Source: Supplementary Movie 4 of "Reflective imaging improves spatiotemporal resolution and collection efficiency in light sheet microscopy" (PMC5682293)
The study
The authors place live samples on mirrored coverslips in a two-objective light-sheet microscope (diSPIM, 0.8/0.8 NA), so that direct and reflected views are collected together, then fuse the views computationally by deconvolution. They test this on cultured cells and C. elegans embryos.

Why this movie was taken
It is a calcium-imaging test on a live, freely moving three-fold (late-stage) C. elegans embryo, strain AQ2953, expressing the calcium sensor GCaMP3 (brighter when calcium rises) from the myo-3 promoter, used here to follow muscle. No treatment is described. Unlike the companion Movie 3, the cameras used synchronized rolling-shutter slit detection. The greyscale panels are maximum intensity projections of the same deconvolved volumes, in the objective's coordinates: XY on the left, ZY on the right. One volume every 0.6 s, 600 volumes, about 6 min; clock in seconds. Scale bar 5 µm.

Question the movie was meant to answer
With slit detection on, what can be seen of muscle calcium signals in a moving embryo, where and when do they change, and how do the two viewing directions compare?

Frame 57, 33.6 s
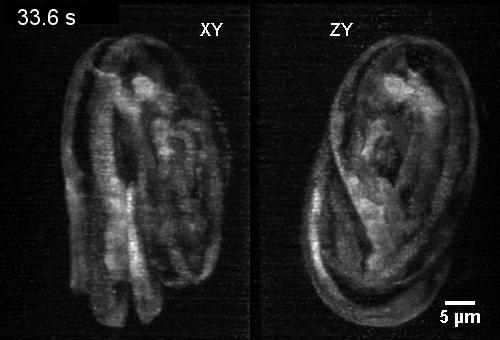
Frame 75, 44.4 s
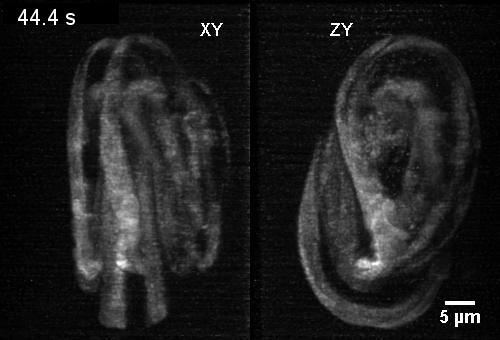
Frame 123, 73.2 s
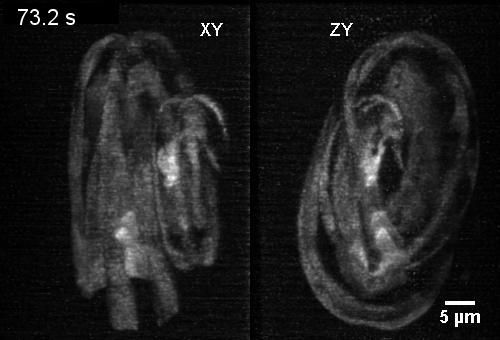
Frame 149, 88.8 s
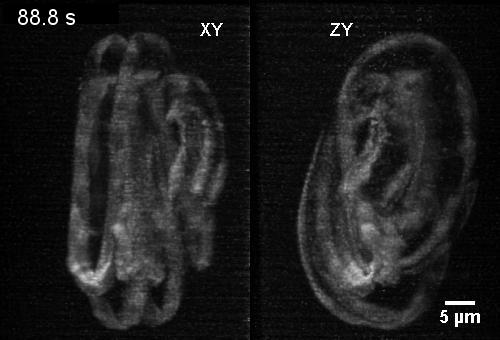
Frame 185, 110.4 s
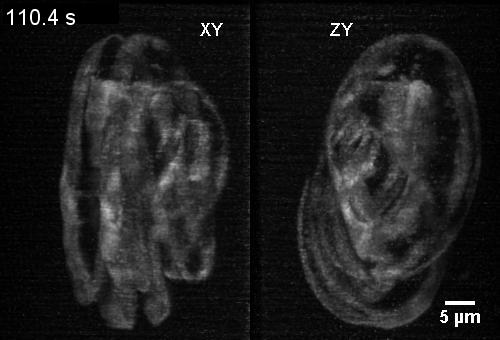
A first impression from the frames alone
Local calcium rise about 3 s before the fold moves. Seen: a patch about 7 µm long brightens from 63.6 s and is intense by 66.0 s in both views while its fold is nearly unchanged. The fold reorganises and a thin arc emerges only from about 67-68 s. This is one of the clearest cases in which brightness cannot simply follow movement. Known: calcium drives muscle shortening. Inference: the delay is long for excitation-contraction coupling, so force may build against the eggshell or an opposing muscle before the fold gives way, or the patch may be unrelated to the later turn.

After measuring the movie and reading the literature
Lit muscle starts moving sooner than it seems
In one worm embryo inside its shell, a muscle patch lit up with calcium and was already sliding and apparently shortening within about 0.6 to 2.4 seconds, so the reported 3-second wait before movement is mostly not there, and many other events in two movies show no consistent delay.

The first reader saw a muscle patch light up in a folded, shell-bound worm embryo about three seconds before its fold moved, and suggested force was building before the fold gave way. The calcium rise is real. The wait is mostly not, and this rests on one patch in one embryo.

Two tests the claim needs come first. Cell length in an unlit channel cannot be measured: the strain carries a red marker, but only green projections are supplied. An automatic sample of brightenings came out against any general lead: in Movie 4 calcium came first in 37 of 75 moving events, in the same volume in 17, and after motion in 21 (median 0 s); in Movie 3 the split was 3, 2 and 1 of 6. The rule is weak, since still dark places also passed as moving in 61 of 80 and 73 of 80.

For the patch itself, brightness is flat, rises from 63.0-63.6 s, about doubles by 66 s in XY and peaks near 67 s in both views. By eye the fold looks still because motion between volumes is below the noise. Tracking the patch's texture shows its upper half 3.4-4.3 px along by 65.4 s and 36-43% of its 2.4 um journey done by 66.0 s, in both views. Brightening in place fakes at most 1.7 px. A bright zone travelling through a still cell fakes more, up to 5.7 px at the end and 2.4 px of wander, so motion is secure only from about 65.4 s and part of the total may be false. The bright outline becomes 28% shorter, and wider. Measured lag is 0.6, 1.2 or 2.4 s depending on view and rule.

The reader was right that the surroundings lag: the right strand stays within 2 px until 66.0 s, and a faster step follows at 66.6-68.4 s. But that strand has its own calcium rise at 65.4 s and another line at 67.2 s, so the step need not be delayed yielding. The arc is bright only at 72.6 s, and the large turn comes at 75-79 s as the patch fades.

The source paper plots calcium alone and uses Movie 4 to show lower background. The paper that made the strain already reports muscle activation leading bending in adults. What is left is one embryo patch whose displacement trails its calcium by 0.6-2.4 s. Ordinary contraction is my reading, about 65%; cause, cell identity and link to the later turn are untested.

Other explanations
1) Near-isometric force build-up, then yielding against shell or antagonist (about 12%). For: slow start and faster step at 66.6-68.4 s; right strand still until 66.0 s. Against: the patch is already moving by 65.4 s, and the step coincides with new calcium in the right strand and left line. No force measure exists.
2) Calcium spreading within a nearly still cell that looks like sliding (about 15%). For: the synthetic wave gives false motion up to 5.7 px; the source paper describes calcium waves in Movie 3. Against: real motion is 2.5 times larger, several internal peaks shift together, the dark notch moves.
3) Passive carriage of the patch by other muscles (about 5-8%). For: the automatic sample shows motion first in 21 of 75 events. Against: quiet surroundings before the rise and least motion at the lower end.
4) Out-of-focus or overlap change, or embryo drift (<3%). Against: both projections brighten together with a stable prior outline; drift of the reference area is about 2 px and opposite in direction.
Separate question: whether the patch has anything to do with the 75-79 s turn, more than 11 s after onset and during its decay. One event cannot tell.

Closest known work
PMC4277086 (opened) is nearest: the paper that made AQ2953. In freely moving adults, corrected muscle activation leads peak curvature by about 50 degrees of the cycle; GCaMP3 peaks 0.13-0.44 s after excitation; about 80 ms contractile latency is quoted. Same: strain, sensor, calcium ahead of mechanical output. Differs: adults, rhythmic bending, no tracking of one muscle patch in a shell. Left as new: only one embryo patch whose displacement trails its calcium by 0.6-2.4 s.
PMC5682293 (source, opened): same data, calcium only.
PMC4731793 (opened): adult body-wall muscle contraction under 15 s optogenetic drive, gradual one-phase kinetics, no calcium.
PMC9448323 (passages read): embryo movement aligned with RIS neuron calcium, not muscle.
PMC4764590 (search result only, not opened): embryo untwisting.
The source's reference 16, earlier embryo calcium imaging, was not found in three searches, so embryo muscle timing may already be published there.

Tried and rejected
Optical flow and frame-to-frame decorrelation: noise floor hides slow sliding. Fixed-reference matching: fails on the patch region as texture changes. Tile cross-correlation: peak at zero lag in both movies, confounded because moving bright tissue changes brightness; most Movie 4 tile events had no detected motion within 8 s. Automatic blob length: boxes clipped, no population figure. XY dark-gap edge: unreliable. Automatic event sample: broad but unspecific, the null moved in 61 of 80 and 73 of 80; it gives no support for a lead. A first version returned nothing. Travelling-zone control: weakened my first claim, because it produces false motion up to 5.7 px.

